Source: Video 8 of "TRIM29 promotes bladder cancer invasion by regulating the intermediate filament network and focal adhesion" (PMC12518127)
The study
The authors use human invasive bladder cancer cell lines, with TRIM29 intact (wild type) or knocked out by CRISPR-Cas9, to ask what TRIM29 does in cell migration and invasion, including its relation to keratin 14 filaments and focal adhesions.

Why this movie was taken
It is one of four movies (Videos 5-8) of focal adhesions in wild-type and TRIM29-knockout UM-UC5 and UM-UC14 cells. The caption gives only the number; from the order of the earlier videos this is probably UM-UC14 TRIM29-knockout, but line and genotype are not confirmed. Cells express mCherry-tagged paxillin (red), a focal adhesion protein, and migrate on collagen-coated glass into the gap left by a removed culture insert. Single panel, live confocal, 63x oil objective, seven z slices per time point; how they were combined is not stated. Frames about 3 min apart; the printed clock (h:min:s) runs from 0 to about 5 h. Scale bar 20 µm.

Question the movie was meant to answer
How do paxillin-marked focal adhesions behave over time in a migrating cell of this type?

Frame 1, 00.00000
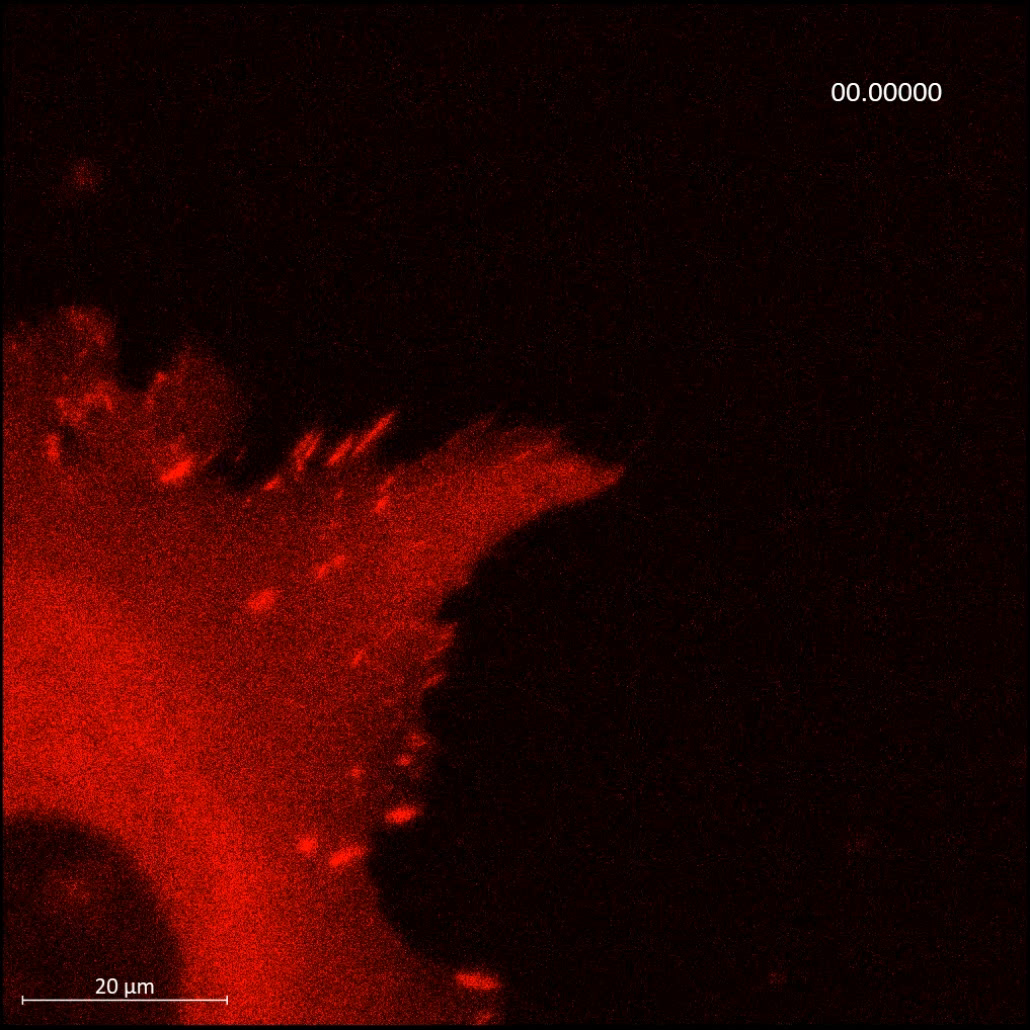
A bladder cancer cell at the edge of a cleared gap grips collagen through focal adhesions, clusters in which integrins bind the matrix outside and paxillin, with other adaptors, helps couple them to contractile actin inside. In migrating cells generally, small adhesions form under the advancing edge; some dissolve within minutes, while others elongate under myosin-driven tension, bear traction and must later be dismantled for the cell to move on. The movie tests how long this cell's adhesions last and whether they turn over as it moves, probably without TRIM29, though genotype is unconfirmed.

At the start the cell is already spread and polarised, with a tapered protrusion reaching into the free space. Paxillin marks elongated plaques, about 2–5 µm long, along the margin; many beside the protrusion align roughly with its axis, as expected if actin bundles pull on them that way. The edge bows inward between anchored points, suggesting tension, and broad lobes further back may be ruffling lamellipodia. Several plaques sit micrometres behind the edge, perhaps older adhesions the front has passed. The diffuse signal is probably unbound cytoplasmic paxillin, bright in the thick region around the nucleus and largely excluded from it. One frame cannot reveal direction of movement or turnover.

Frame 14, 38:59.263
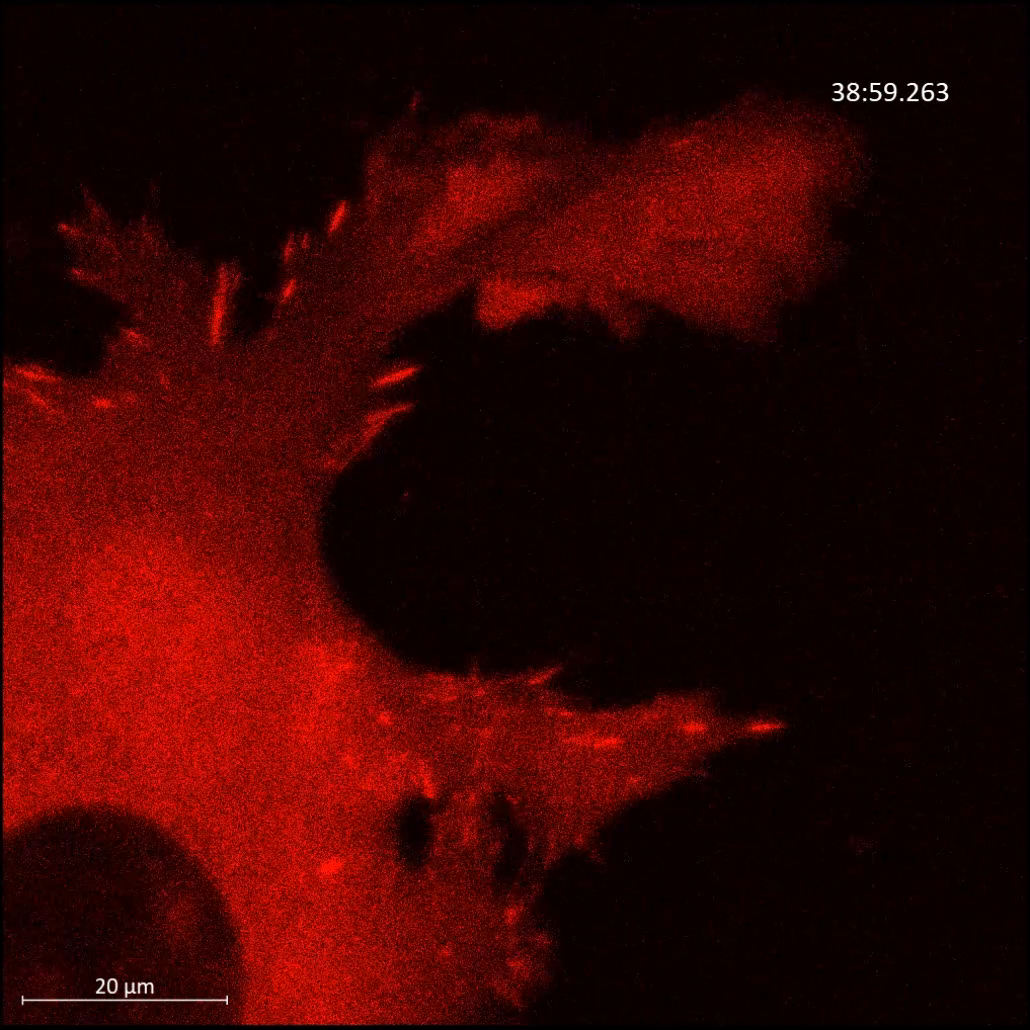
The cell explores the gap with short-lived protrusions rather than one steady front, while some adhesions outlast them. The original tapered protrusion withdrew within six minutes, so it was not the stable axis of polarity implied earlier. A broad lamella then spread over nearby free surface, narrowed to a stalk and swung its wide tip sideways; probably Rac- and Arp2/3-driven actin assembly extends such sheets and myosin narrows them. A second protrusion advanced about 2 µm/min, then stalled and tapered, with paxillin plaques along it and at its tip.

One plaque cluster stayed fixed on the collagen for all 39 minutes: first at the margin, then beneath the lamella, now anchoring the smooth concave edge between protrusions and beginning to fade. Other plaques behind the old edge vanished, so lifetimes vary. The large lamella's tip has few plaques and may be weakly attached. The nucleus's leading side has shifted only about 6 µm, so the protrusions have outpaced the body.

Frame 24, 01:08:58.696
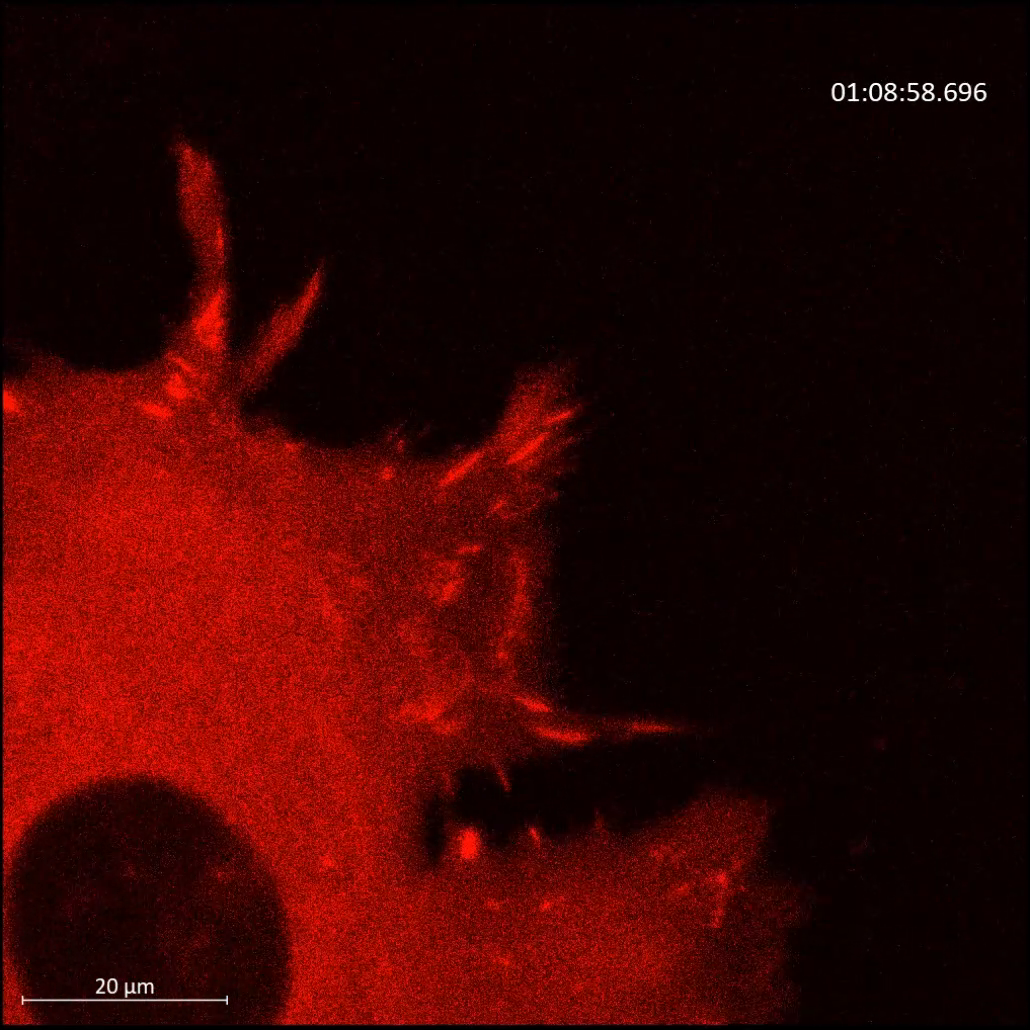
The cell abandons its far-reaching lamella and fills in ground nearer the body, where it builds new adhesions. The large lamella narrowed by 48 min, collapsed by 54 min into a short remnant and was gone by 60 min, consistent with weak anchorage. The remnant's diffuse paxillin signal probably reflects thickened cytoplasm. Meanwhile a new sheet spread into the concave bay, first dotted with small adhesions, later with oriented plaques, advancing its margin about 20 µm. Another lamella beside the nucleus advanced about 15 µm in the last six minutes.

The long-lived plaque cluster kept fading until about 42 min, to half its early contrast, then brightened again at the same site from 48 min as fresh sheet and the collapsing lamella reached it. A younger plaque beside it lengthened from about 5 to 8–9 µm by 63 min. The margin then swept back past both within three to six minutes and they vanished, perhaps by detachment or abrupt disassembly under load. The other protrusion thinned and its tip withdrew, though basal plaques persist. One slender projection lengthened as its neighbour shortened. The nucleus advanced about 5 µm, so the body is beginning to follow.

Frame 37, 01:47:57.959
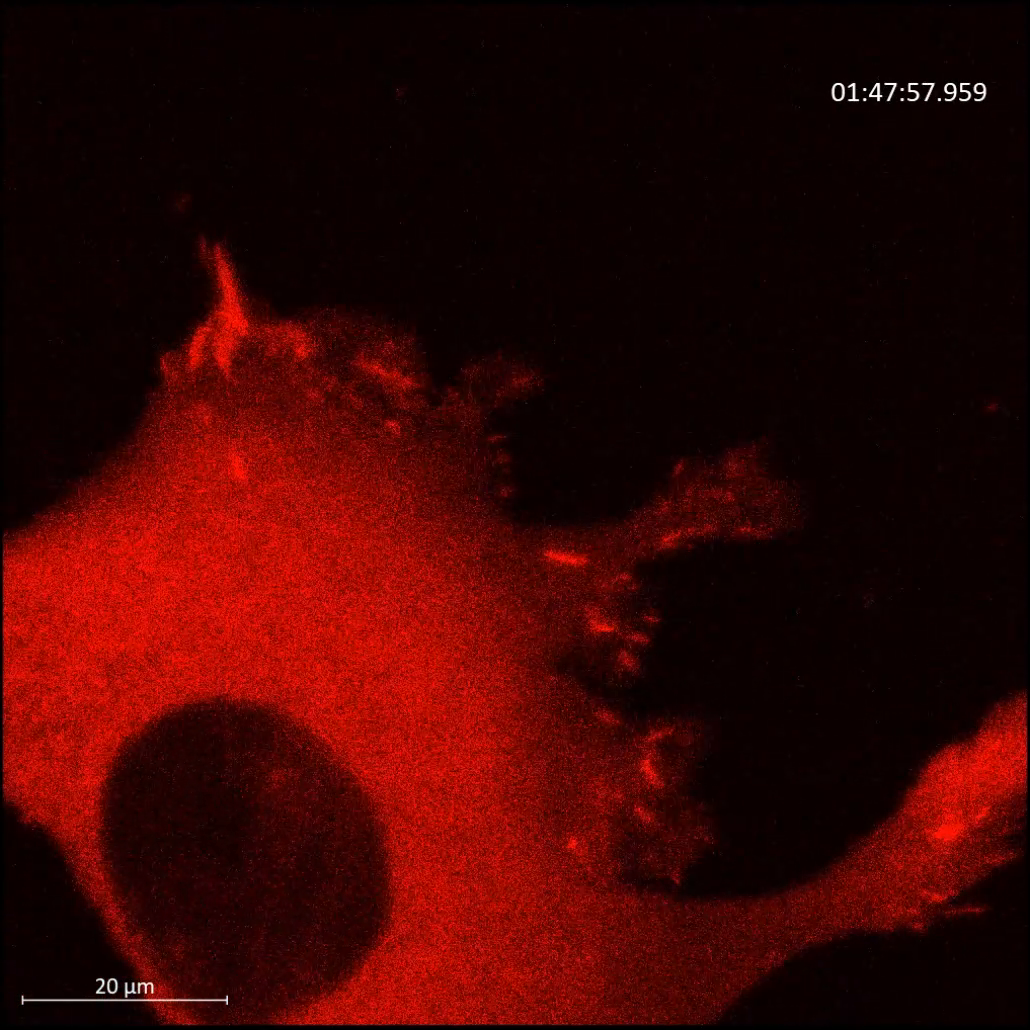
The cell body now follows its protrusions: the nucleus moved about 12 µm toward the gap, roughly twice its earlier rate, while the flanks behind drew in and bare collagen appeared behind the nucleus. Probably actomyosin contraction pulls the body against forward adhesions while rear ones release.

Those adhesions behave differently. At the base of the forked protrusion, a plaque group stays nearly fixed for all 39 minutes, holding the margin in a taper even as the tip withdraws. An inner plaque also stays put and bright until 1:39, then loses most of its signal within three minutes. The cytoplasm around it grows no brighter in that step, so the cell probably dismantled this adhesion rather than hiding it.

The lamella beside the nucleus splits: one lobe curls up to the slender projection and withdraws by 1:30, leaving a plaque-bearing spike, while the other becomes a long, thick-ended arm. So the cell has not settled on filling nearby ground. After 1:36, new sheets dotted with small adhesions spread into the bays, one within six minutes.

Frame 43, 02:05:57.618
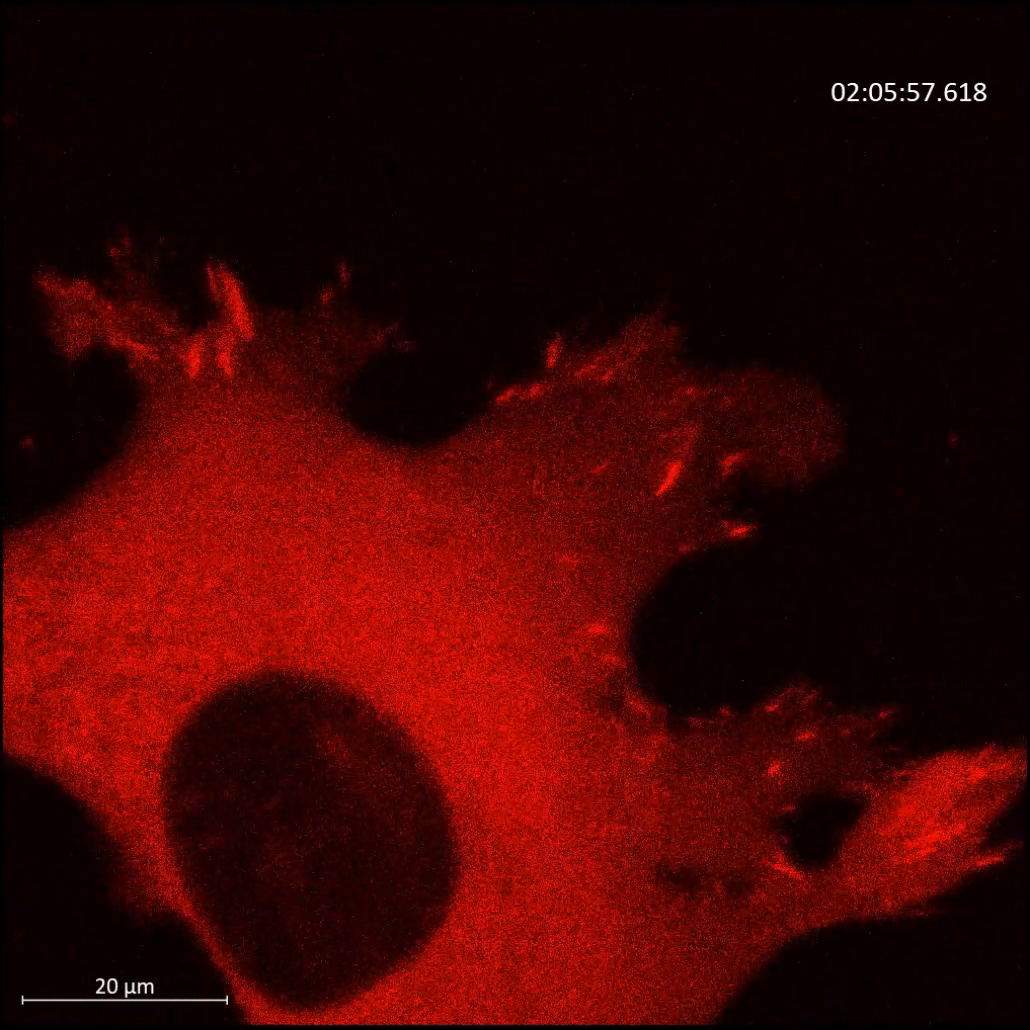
The cell now consolidates its front: sheets from neighbouring protrusions join into broader lamellae, and the nucleus follows about 7 µm, a little faster than before at roughly 0.4 µm/min. By 1:53 new sheet bridges the two upper protrusions. The lamella nearer the nucleus surges about 20 µm in nine minutes, probably driven by branched actin, then meets the thick-ended arm by 1:59, leaving a shrinking window of bare collagen.

The adhesions stay put as the cell moves over them. One small plaque at a protrusion's edge persists for all 18 minutes, lengthening to about 4 µm as sheet spreads past it, consistent with maturation along a contractile actin bundle. Another behind it holds its place, then fades after 1:59. Its signal drops by about a third while the cytoplasm around it does not brighten, so it is probably being dismantled. The forked protrusion's basal plaques have now lasted nearly an hour while lobes beside them come and go. Elsewhere, the ragged edge between the two lamellae loses most of its small adhesions and smooths into a concave arc, suggesting contractile tension between anchored flanks.

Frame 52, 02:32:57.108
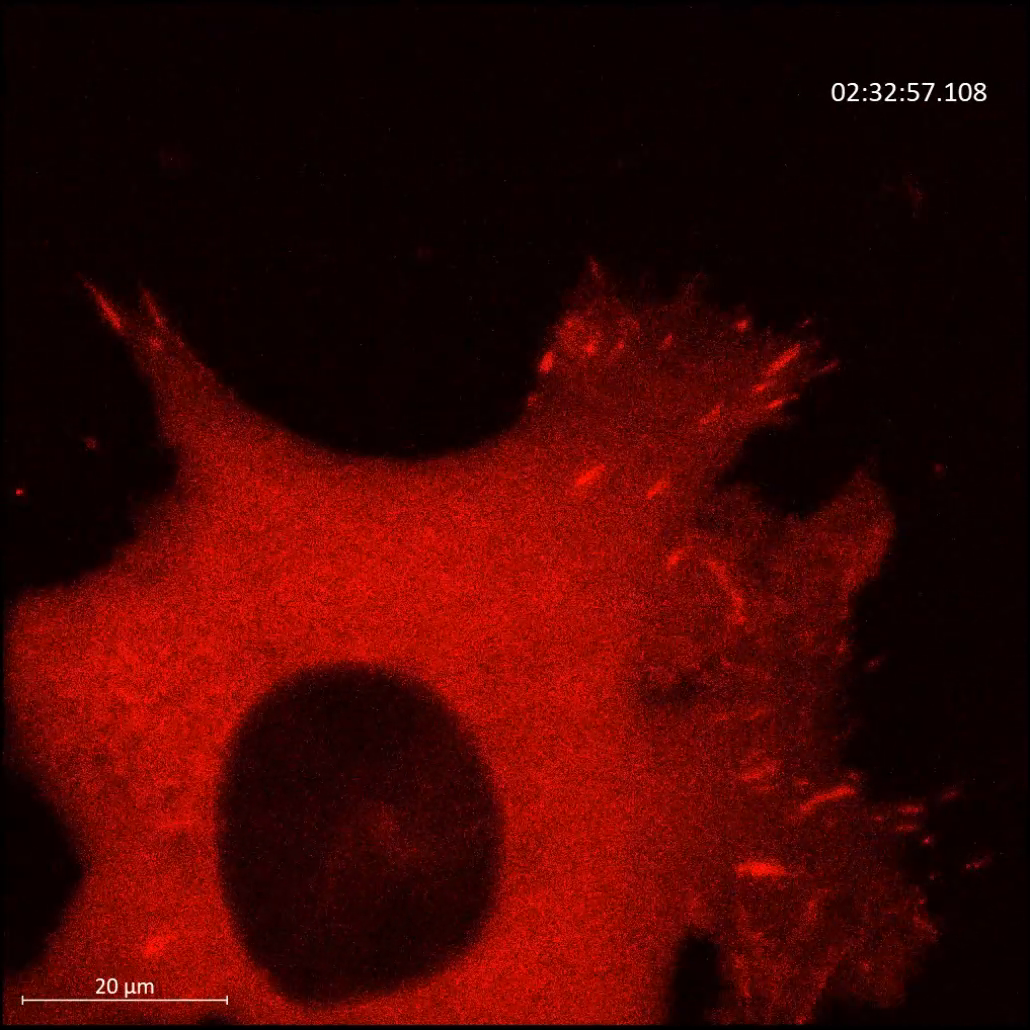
The cell loses its long thick-ended arm, then rebuilds a front from adhesions at its base. Between 2:12 and 2:18 the arm shrinks to thin strands and withdraws, leaving small paxillin plaques beyond the visible margin. These hold their places, and some persist to 2:33, so something still grips the collagen there; perhaps dim retraction fibres hold them, or they tore off. From 2:18 a new sheet grows at about 2 µm/min, probably by branched actin assembly, then curves around the bay and joins the upper lamella by 2:33, closing over bare collagen.

Plaques at the arm's base stay fixed throughout. One, small at 2:06, brightens by 2:15 and fades after 2:27 as sheet passes it, consistent with tension-driven growth then turnover; a neighbour persists from 2:15 to the end. The forked protrusion's basal plaques finally disappear between 2:15 and 2:24, after over an hour, as its margin draws into a smooth arc and spike.

The nucleus advances about 5 µm. Behind it, sheet re-covers collagen by 2:12, so the rear retraction noted earlier was not lasting.

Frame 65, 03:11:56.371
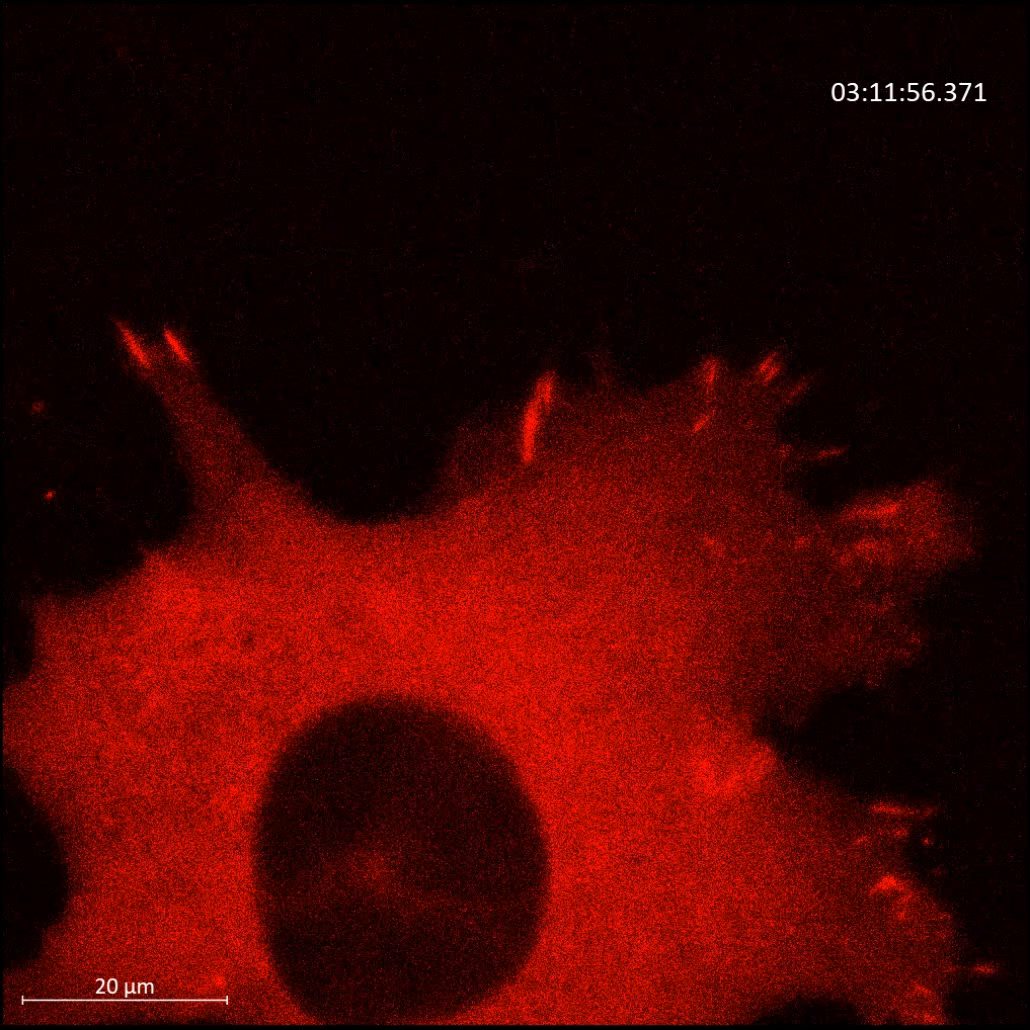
The cell makes its fastest advance yet but cannot hold it. After 2:45 the upper lamella surges about 26 µm in nine minutes, probably powered by branched actin assembly. It broadens by 3:00, then withdraws past its starting line by 3:12, although small adhesions had formed in it. A thin bridge of cytoplasm to the slender projection breaks as it goes.

Two adhesions in line outlast this cycle. A marginal plaque about 2 µm long at 2:33 lengthens to about 4 µm, while a second, barely visible at first, grows just inside it to about 4 µm by 3:03. Both creep inward only slowly as sheet spreads over them and then retreats, and by 3:12 they touch, forming a chain 8–9 µm long. In other cells adhesions elongate along an actin bundle (PMC3726642), so these two probably share one. The slender projection's two tip plaques slide about 4–5 µm inward as it shortens. In other cells, local actomyosin contraction can make adhesions slide inward (PMC11217342), so adhesions here are not always stationary.

The join between lamellae did not last: it opened by 2:39, and new sheet started refilling the bay by 3:06.

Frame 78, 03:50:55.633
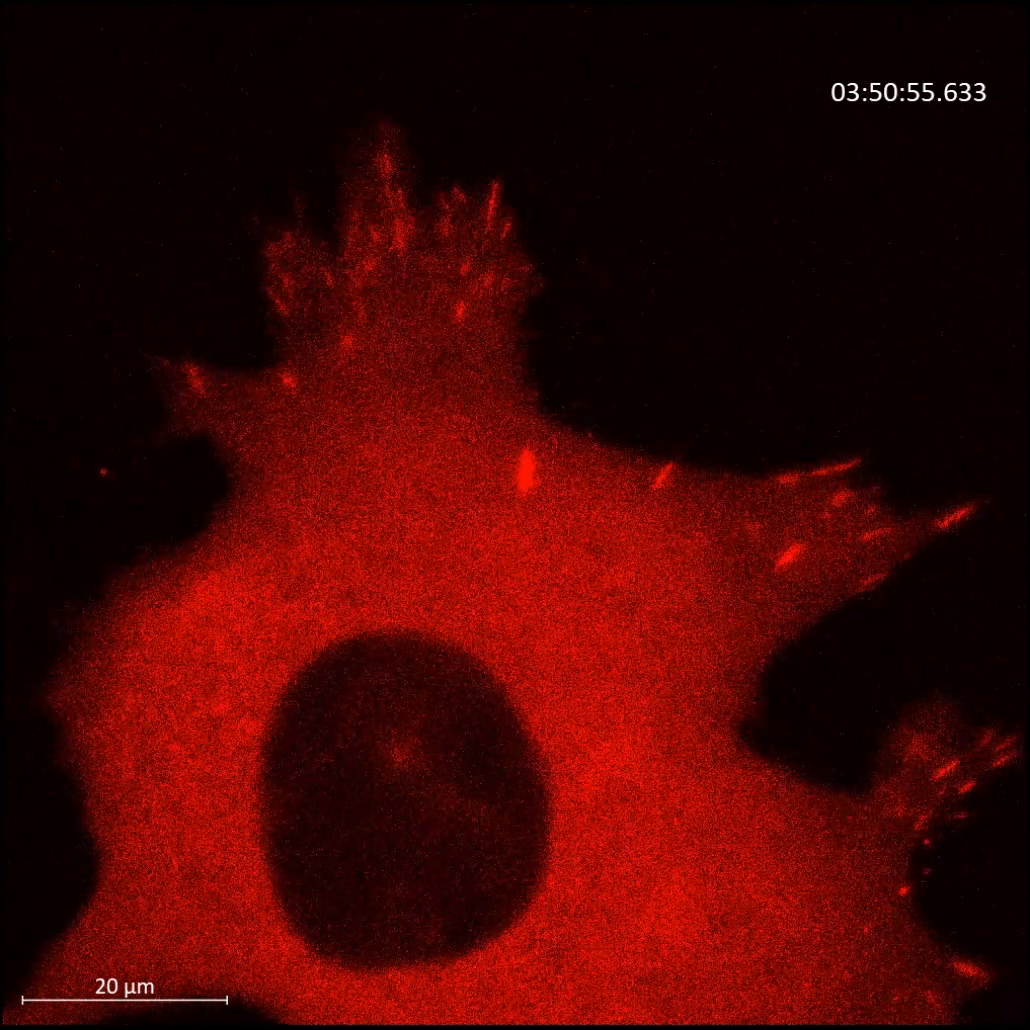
The cell commits its front to the concave bay between the slender projection and the in-line plaques. Ruffled sheets appear there by 3:18 and merge into one broad lamella by 3:39, which probably grows by branched actin assembly. From 3:45 its sides narrow while its centre extends, ending nearly 40 µm beyond the old bay edge. Small adhesions form inside it, and by 3:51 many align with its axis, suggesting actin bundles now pull on them.

Meanwhile the former front withdraws 8–10 µm and tightens into a concave arc between plaque-bearing anchors, as contractile tension would produce. The in-line plaques part company: the outer one shifts sideways with the retreating margin and is gone by 3:51, while the inner one shortens from about 6 to under 5 µm. Its outer end retreats 4–5 µm and its inner end moves inward about 3 µm, probably through uneven disassembly and assembly rather than dragging alone. The slender projection's tip plaques also slide inward; one vanishes and the other dims after 3:45.

The nucleus advances about 6 µm and the flank behind draws in, so the body follows this front.

